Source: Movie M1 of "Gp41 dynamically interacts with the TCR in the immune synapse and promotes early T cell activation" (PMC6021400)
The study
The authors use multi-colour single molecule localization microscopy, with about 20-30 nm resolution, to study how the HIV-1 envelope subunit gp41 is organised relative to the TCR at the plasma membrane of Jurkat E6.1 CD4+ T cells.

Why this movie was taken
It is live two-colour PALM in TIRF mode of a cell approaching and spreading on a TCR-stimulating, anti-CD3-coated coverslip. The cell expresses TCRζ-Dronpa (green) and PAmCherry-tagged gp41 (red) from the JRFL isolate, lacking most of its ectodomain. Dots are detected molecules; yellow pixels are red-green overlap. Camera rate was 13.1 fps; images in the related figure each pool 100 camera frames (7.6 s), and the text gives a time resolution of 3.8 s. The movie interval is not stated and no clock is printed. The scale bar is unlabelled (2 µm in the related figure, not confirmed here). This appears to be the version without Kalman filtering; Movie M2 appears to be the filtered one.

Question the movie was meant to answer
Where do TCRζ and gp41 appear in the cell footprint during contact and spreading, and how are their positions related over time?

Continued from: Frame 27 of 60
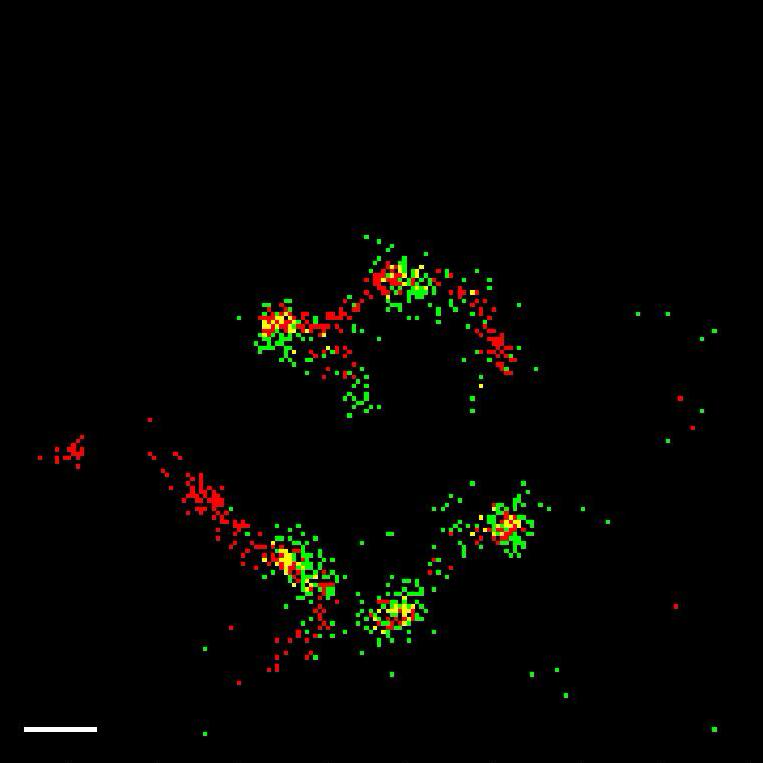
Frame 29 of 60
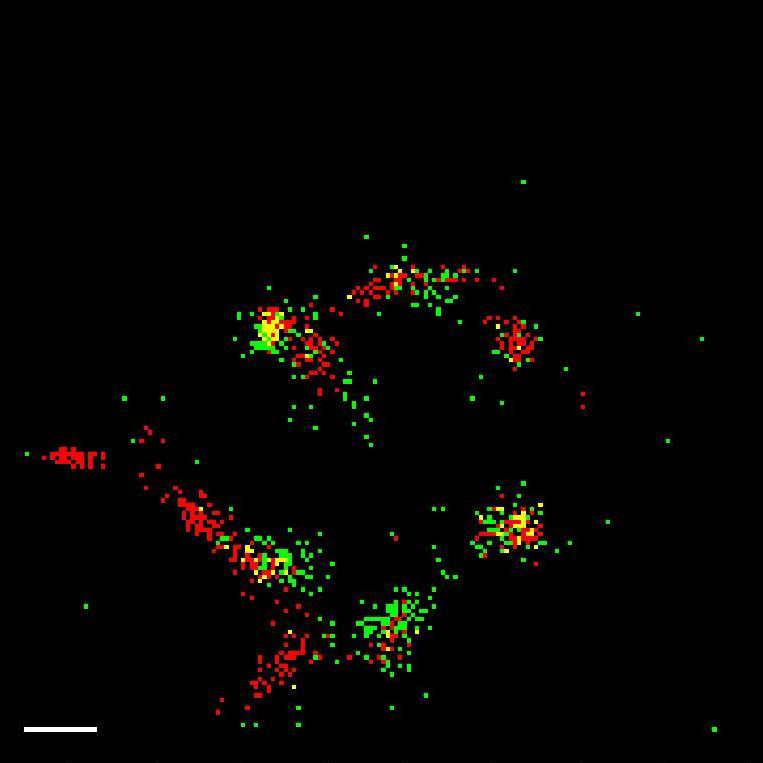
The T cell is withdrawing links from the glass while keeping separate footholds, so the bridge I took for a settling fold was only a brief contact. gp41 along it thins first and then leaves a gap, and the sparse link between the lowest contact and its neighbour also fades. Beyond the uppermost contact, the curved gp41 strand breaks and its end rounds into a compact patch with a little TCRζ. The linking membrane has probably lifted out of TIRF range, although gp41 could also have moved into the contacts.

Pairing stays local. The best-mixed contact tightens around a denser overlapping core, and the contact across the footprint gains gp41 and overlap. The lowest contact instead loses gp41 from its centre and becomes mostly TCRζ, with gp41 on its outer side.

The two outward processes remain gp41-rich and nearly free of TCRζ: the long protrusion's tip refills, and the newer process fills in further outward as its base thins, probably because it is extending or its outer part is settling.

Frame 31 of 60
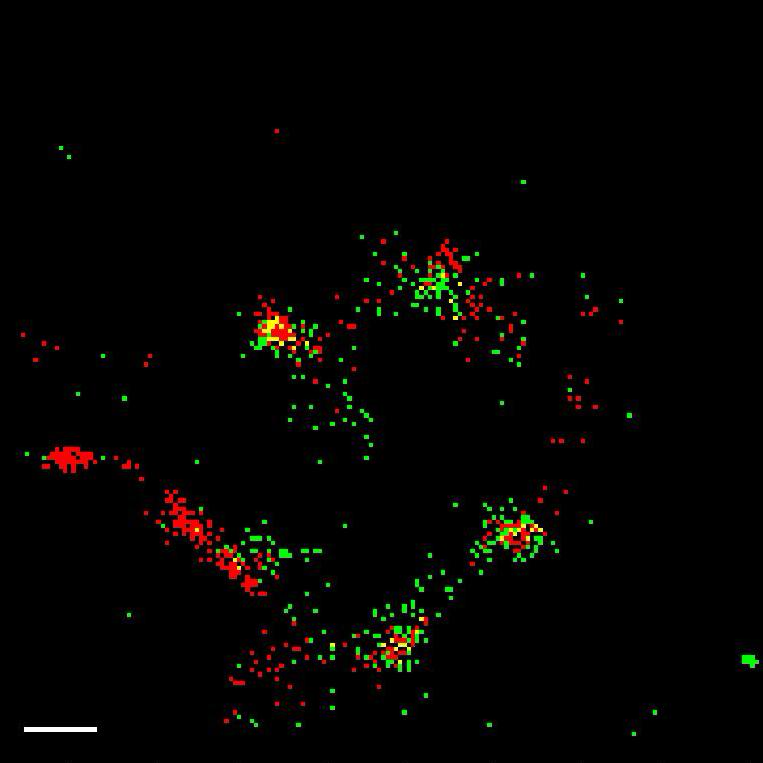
The T cell is unmixing the two proteins in most of its contacts, with the lowest contact as the exception. Overlap falls by about a third across the footprint. In the contact below the long protrusion it falls stepwise: gp41 gathers along the outer edge, in line with the shaft, while TCRζ thins by about half and remains on the inner flank. The contact across the footprint loses half its overlap, mainly because its gp41 thins. In the lowest contact, the dense TCRζ disperses and gp41 enters the middle, leaving a mixed core fringed by TCRζ. TCRζ declines by about a tenth overall, so receptor dispersal or Dronpa bleaching could contribute to the general loss, but the opposite change in one contact needs a local cause. Membrane tips are probably tilting or flattening differently, although lateral movement within each contact would look similar.

The best-mixed contact keeps its core but loses most of its inner gp41 strand. The newer process thins throughout, which weakens my idea that it was extending, while the long protrusion keeps its gp41 tip. Beyond the uppermost contact, the compact gp41 patch disperses and the contact reshapes outward. A sparse trail, mostly TCRζ, now links the two lower contacts, so gp41 does not mark every link.

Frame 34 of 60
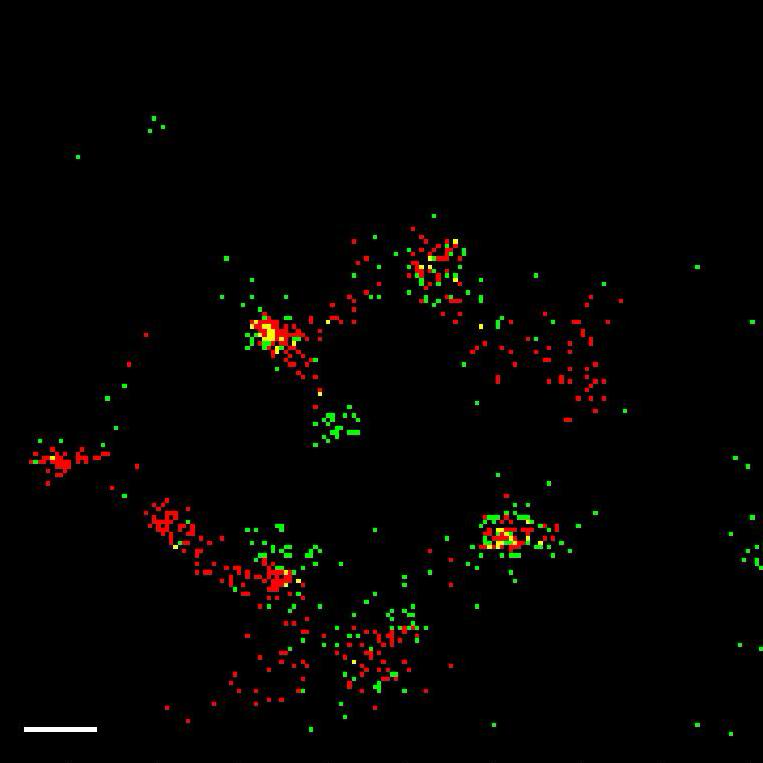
The T cell is re-forming the inner contact I described it as giving up. TCRζ scattered inside the ring gathers step by step into a small patch, while the gp41 strand from the best-mixed contact refills toward it and again stops at its edge with almost no overlap. The return of the same arrangement favours membrane that lifted and resettled on anti-CD3, although dispersed TCRs could also have been gathered again.

On the far side, gp41 builds a loose band well beyond the uppermost contact, nearly free of TCRζ, probably another fold or protrusion reaching the glass. The uppermost contact itself loses TCRζ and becomes more gp41-rich.

In the contact below the long protrusion, gp41 first loosens along its outer edge, then regathers into a focus beside the TCRζ, with little overlap. The lowest contact loosens and loses overlap as the TCRζ-rich link to its neighbour fades, yet that neighbour and the best-mixed contact keep overlapping cores, so pairing remains local.

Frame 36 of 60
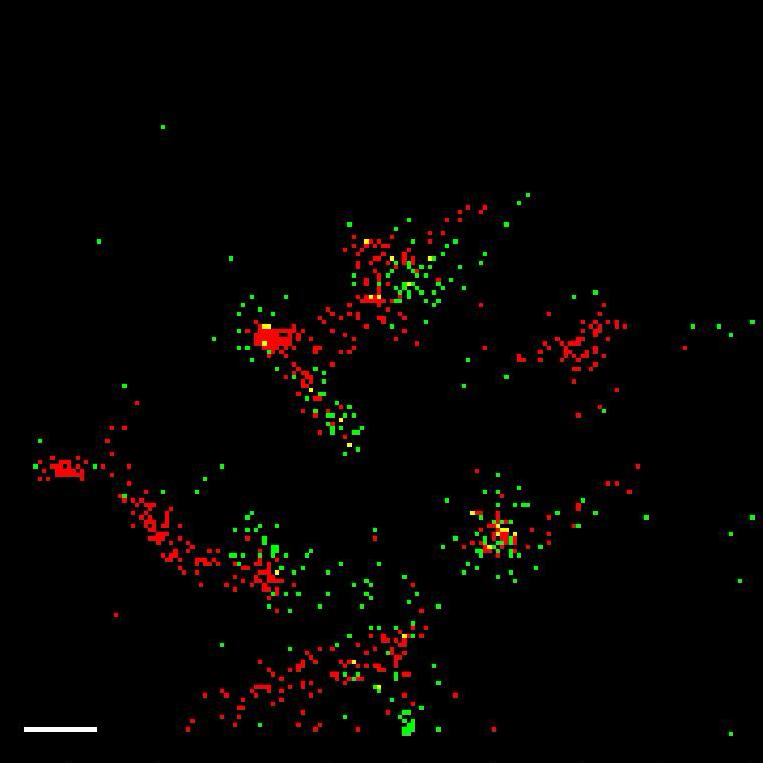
The T cell is letting the two proteins meet along the inner strand, so the recurring boundary at the inner TCRζ cluster is not fixed. TCRζ first extends back along the gp41 strand, then scattered gp41 enters the cluster and a few pixels overlap, probably as the fold between them flattens or the proteins mingle within it. The best-mixed contact does the opposite: its core becomes almost all gp41 as TCRζ thins, although its neighbour across the footprint keeps some central overlap.

gp41 refills the bridge to the uppermost contact and gathers on that contact's near side, leaving TCRζ on the far side. The loose gp41 band beyond condenses, still without TCRζ.

At the lowest contact's outer end, beside the edge of the recorded field, a small dense TCRζ patch appears in one step. Its detections then repeat at exactly the same positions, as isolated bursts well outside the cell have done. It is probably one brief blinking burst carried over by image pooling, so it is weak evidence that TCRζ can lead at an outer site. The newer gp41 process now joins this contact, so its origin at the contact below the long protrusion looks doubtful.

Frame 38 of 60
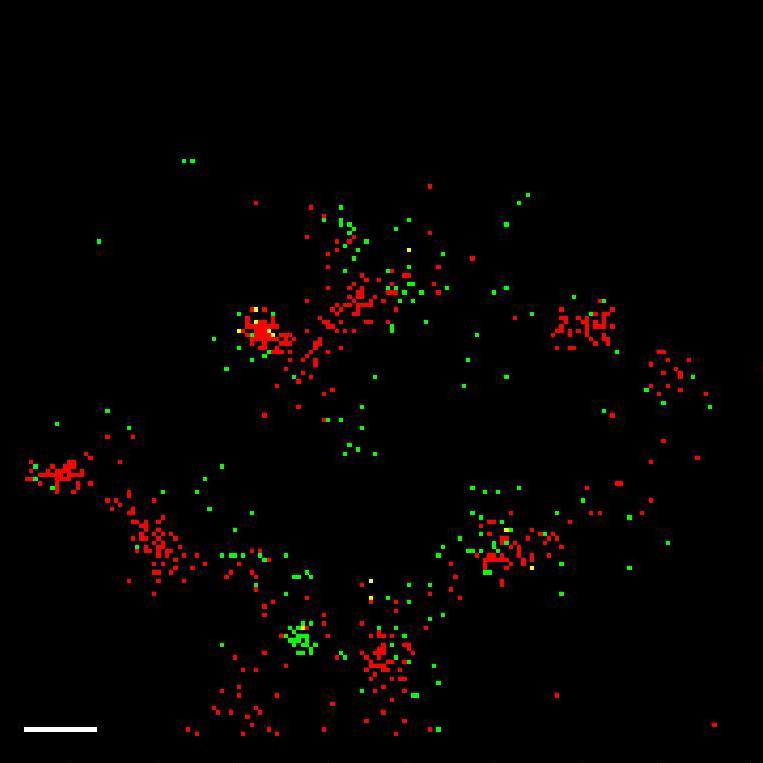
The T cell is replacing a shared contact with a TCRζ-rich one nearby. As the contact below the long protrusion breaks up and both proteins thin, TCRζ first appears as a loose cluster between it and the lowest contact, then condenses with almost no gp41 inside. New detections keep being added there, so this is more than a single burst. Fresh membrane has probably settled on anti-CD3 and captured TCRs there. Receptors could also have come from the fading contact, but they would have left its gp41 behind. The small dense TCRζ patch at the lowest contact's outer end gained nothing after it appeared and is now gone, as expected of a brief burst rather than a foothold.

Elsewhere TCRζ is declining: its detections fall by about a third across the footprint, against about a tenth for gp41. Dronpa bleaching, internalization or dispersal of TCRs could each contribute. The inner contact fails again, its TCRζ scattering as the gp41 strand thins, while gp41 strengthens along the bridge to the uppermost contact. The contact across the footprint becomes more two-sided, with gp41 mostly outward and TCRζ inward. Beyond the compact far-side gp41 band, a second sparse gp41 patch persists with little TCRζ, probably another outer touchdown.

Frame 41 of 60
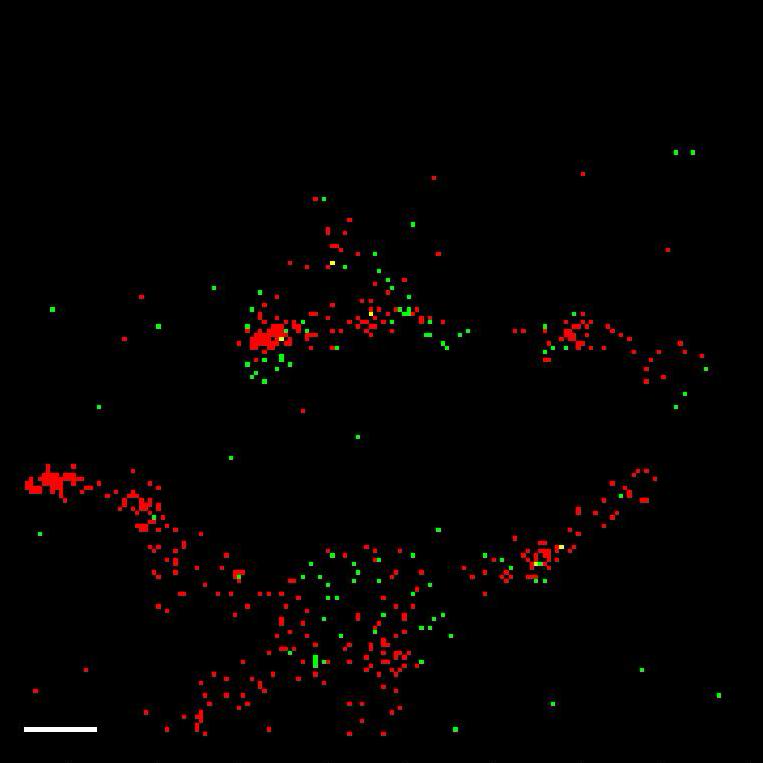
The T cell is loosening its lower contacts into one broad, thin zone while the middle of the footprint empties. The new TCRζ-rich cluster first stretches toward the outside, then breaks down to a small streak, so anti-CD3 did not hold it for long. Over the same interval, scattered TCRζ and gp41 fill the area from this cluster to the lowest contact and the inner margin, interspersed but rarely overlapping. This probably reflects a fold flattening onto the glass and its contents dispersing. TCRζ also falls by about two fifths over the whole footprint while gp41 hardly changes, so Dronpa bleaching or general TCR loss could also thin the cluster, as could membrane lifting there.

gp41 increasingly traces continuous lines around the empty centre. The long protrusion's tip becomes denser without TCRζ and reaches the edge of the recorded field, so any further extension could no longer be seen; its shaft now runs through the broken-up contact toward the lower zone. The newer process lines up with the site of the lost cluster. The contact across the footprint shrinks outward, losing inner TCRζ as a gp41 trail extends beyond it. At the best-mixed contact, TCRζ instead collects along the inner edge of a gp41 core, restoring its two-sided arrangement.

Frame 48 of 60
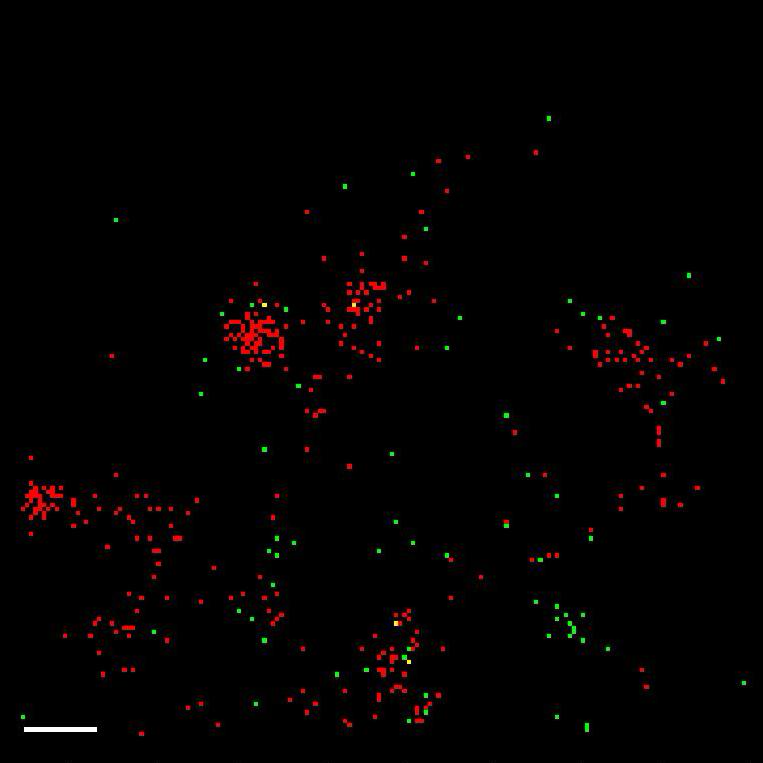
The T cell is breaking up its ring of contacts, and gp41 holds its sites better than TCRζ. The broad lower zone first condenses into a gp41-rich band, then splits, leaving a loose lowest contact that still mixes both proteins; its flattening was therefore brief. The best-mixed contact keeps a round gp41 core but progressively loses TCRζ, as does the uppermost contact, where gp41 regathers. Dronpa bleaching could contribute, as could TCR dispersal or internalization, which is known after TCR stimulation but cannot be seen here.

TCRζ loss is not uniform. As the contact across the footprint fades, a TCRζ cluster forms about one scale bar outward, almost free of gp41, perhaps where newly settled membrane meets anti-CD3.

The long protrusion's gp41 tip endures while its shaft fills near the cell, then disperses. A side trail near the tip comes and goes, and a loose gp41 patch appears alongside, probably through brief probing by membrane folds.

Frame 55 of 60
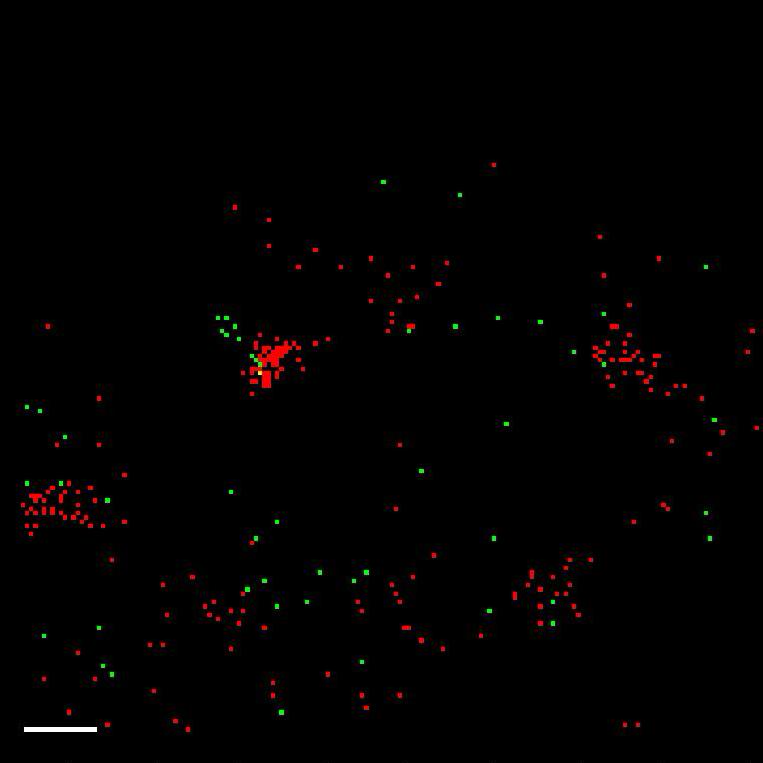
The T cell is losing most of its lower footholds and keeping a few gp41-rich ones, so gp41 holds its sites less well than I suggested. The lowest contact thins and is largely gone, with gp41 lost as well as TCRζ. The uppermost contact first joins the best-mixed one through a gp41 bridge, then both bridge and contact disperse, probably as a fold settles and lifts again. Bleaching of both reporters may add to the decline.

The outlying TCRζ cluster loosens and vanishes, and a loose gp41 patch then gathers slightly inward of its site. gp41 can therefore follow TCRζ, although nothing shows that the same membrane carries both.

The best-mixed contact keeps a tightening gp41 core. A few TCRζ detections enter it, then TCRζ lines up outward from its edge, so its TCRζ loss was not final.

The long protrusion's tip disperses as gp41 fills a curved strand toward the side patch, then regathers as that patch breaks up, consistent with membrane alternately lifting and resettling.

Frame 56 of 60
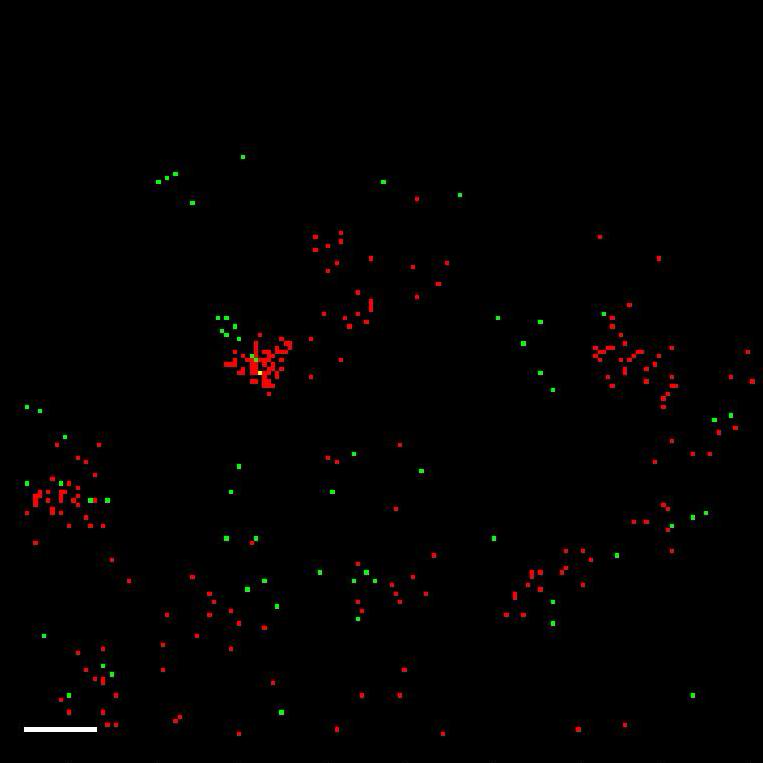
The T cell changes little in this single step. The best-mixed contact keeps a dense gp41 core; the core looks slightly broader and more clumped, with gp41 extending outward around the few TCRζ detections at its edge. About half of the gp41 detections are carried over from the previous image and the core's amount and overlap hardly change, so this need not be more than sampling, although a slight flattening or tilting of the membrane tip would look the same. The TCRζ line reaching outward shows no new recruitment, because its detections recur at the same positions.

Between this contact and the uppermost contact's former site, gp41 disappears from the near edge of that site and appears as two loose groups closer to the best-mixed contact. A fold may be brushing the glass again, but the detections are too sparse to show a restored bridge or movement of the same molecules. A small loose group of gp41 with a few TCRζ also appears at the outer margin below the long protrusion, perhaps another probe. The protrusion's own gp41 tip persists with only a little TCRζ, and the middle remains sparse.

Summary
Anti-CD3 on the glass binds the TCR complex; in T cells generally, this starts Lck and ZAP-70 signalling and actin-driven spreading. Times are frame numbers, as no interval or clock is given. This cell touched down at a few patches containing TCRζ and gp41 (frame 1), then formed an outer ring around a sparse centre (frames 6-14). Contacts were unstable, with several probes appearing and vanishing. TCRζ became concentrated in outer contacts from frame 18, and overlap was highest at frames 22-26, while gp41 also marked strands and a long protrusion. An inner TCRζ cluster formed (20), grew (22), failed (27), re-formed smaller (34) and failed again (38). TCRζ then fell by about four fifths between frames 26 and 41 while gp41 held steady or rose; from 41 to 56 contacts loosened and both declined, gp41 by about half and TCRζ by two fifths. By frame 56 the remaining dense sites were mainly gp41-rich, and the outermost gp41 lay nearly twice as far from the centre as at the start. The cell thus extended its reach through changing footholds rather than a continuous sheet. Membrane lifting from TIRF range, bleaching or protein movement could each explain losses.

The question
The movie answers partly. Both proteins concentrate in discrete contacts, with mixed cores or side-by-side zones (frames 1, 14, 25). gp41 often extends into outer protrusions with little TCRζ (14, 25, 36, 56). On average gp41 lay further out than TCRζ in frames 7-12 and 29-47, but the two were at similar distances around 19-28; an outlying TCRζ cluster at 48 is an exception. Overlap was about 1.3 to 1.8 times what remained when one protein's map was displaced by about 6% of the scale bar, so some of it is finer than merely sharing a contact, although signal leaking between channels is not excluded. The relationship is therefore local and changing: partial sharing, no fixed order, and reduced overlap late. The movie cannot show binding, co-transport or causality, because molecules are not tracked and no membrane marker is present. Successive images share detections (gp41 over about two images, TCRζ over about three), so a patch seen in two or three images may be a single event. Unequal bleaching and detection, a protrusion tip that reaches the edge of the recorded field, and having one cell also limit conclusions about overlap, extension and TCRζ loss.

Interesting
A long gp41-rich protrusion stays nearly free of TCRζ while joining a mixed contact (frames 25, 36). gp41 may enter or remain in such processes more readily. The pattern is clear; the cause is uncertain. A membrane dye, an actin label and swapped fluorophores would test it, as would gp41 cytoplasmic-tail mutants.

The inner TCRζ cluster returned at the end of the same gp41 strand (20-38). A membrane fold may repeatedly settle on anti-CD3. I am moderately sure of recurrence, less of mechanism. Interference reflection or axial imaging with single-particle tracking could separate resettling from regathering, and glass coated with a non-TCR antibody would test the need for TCR binding.

Around frame 31 the lowest contact mixed while three others lost overlap, so local membrane shape or actin may control sorting on top of a general decline. I am fairly sure of the asynchrony, but sparse sampling could exaggerate it. Repeated cells, randomised-position controls, a neutral membrane protein and acute actin inhibition would test it.

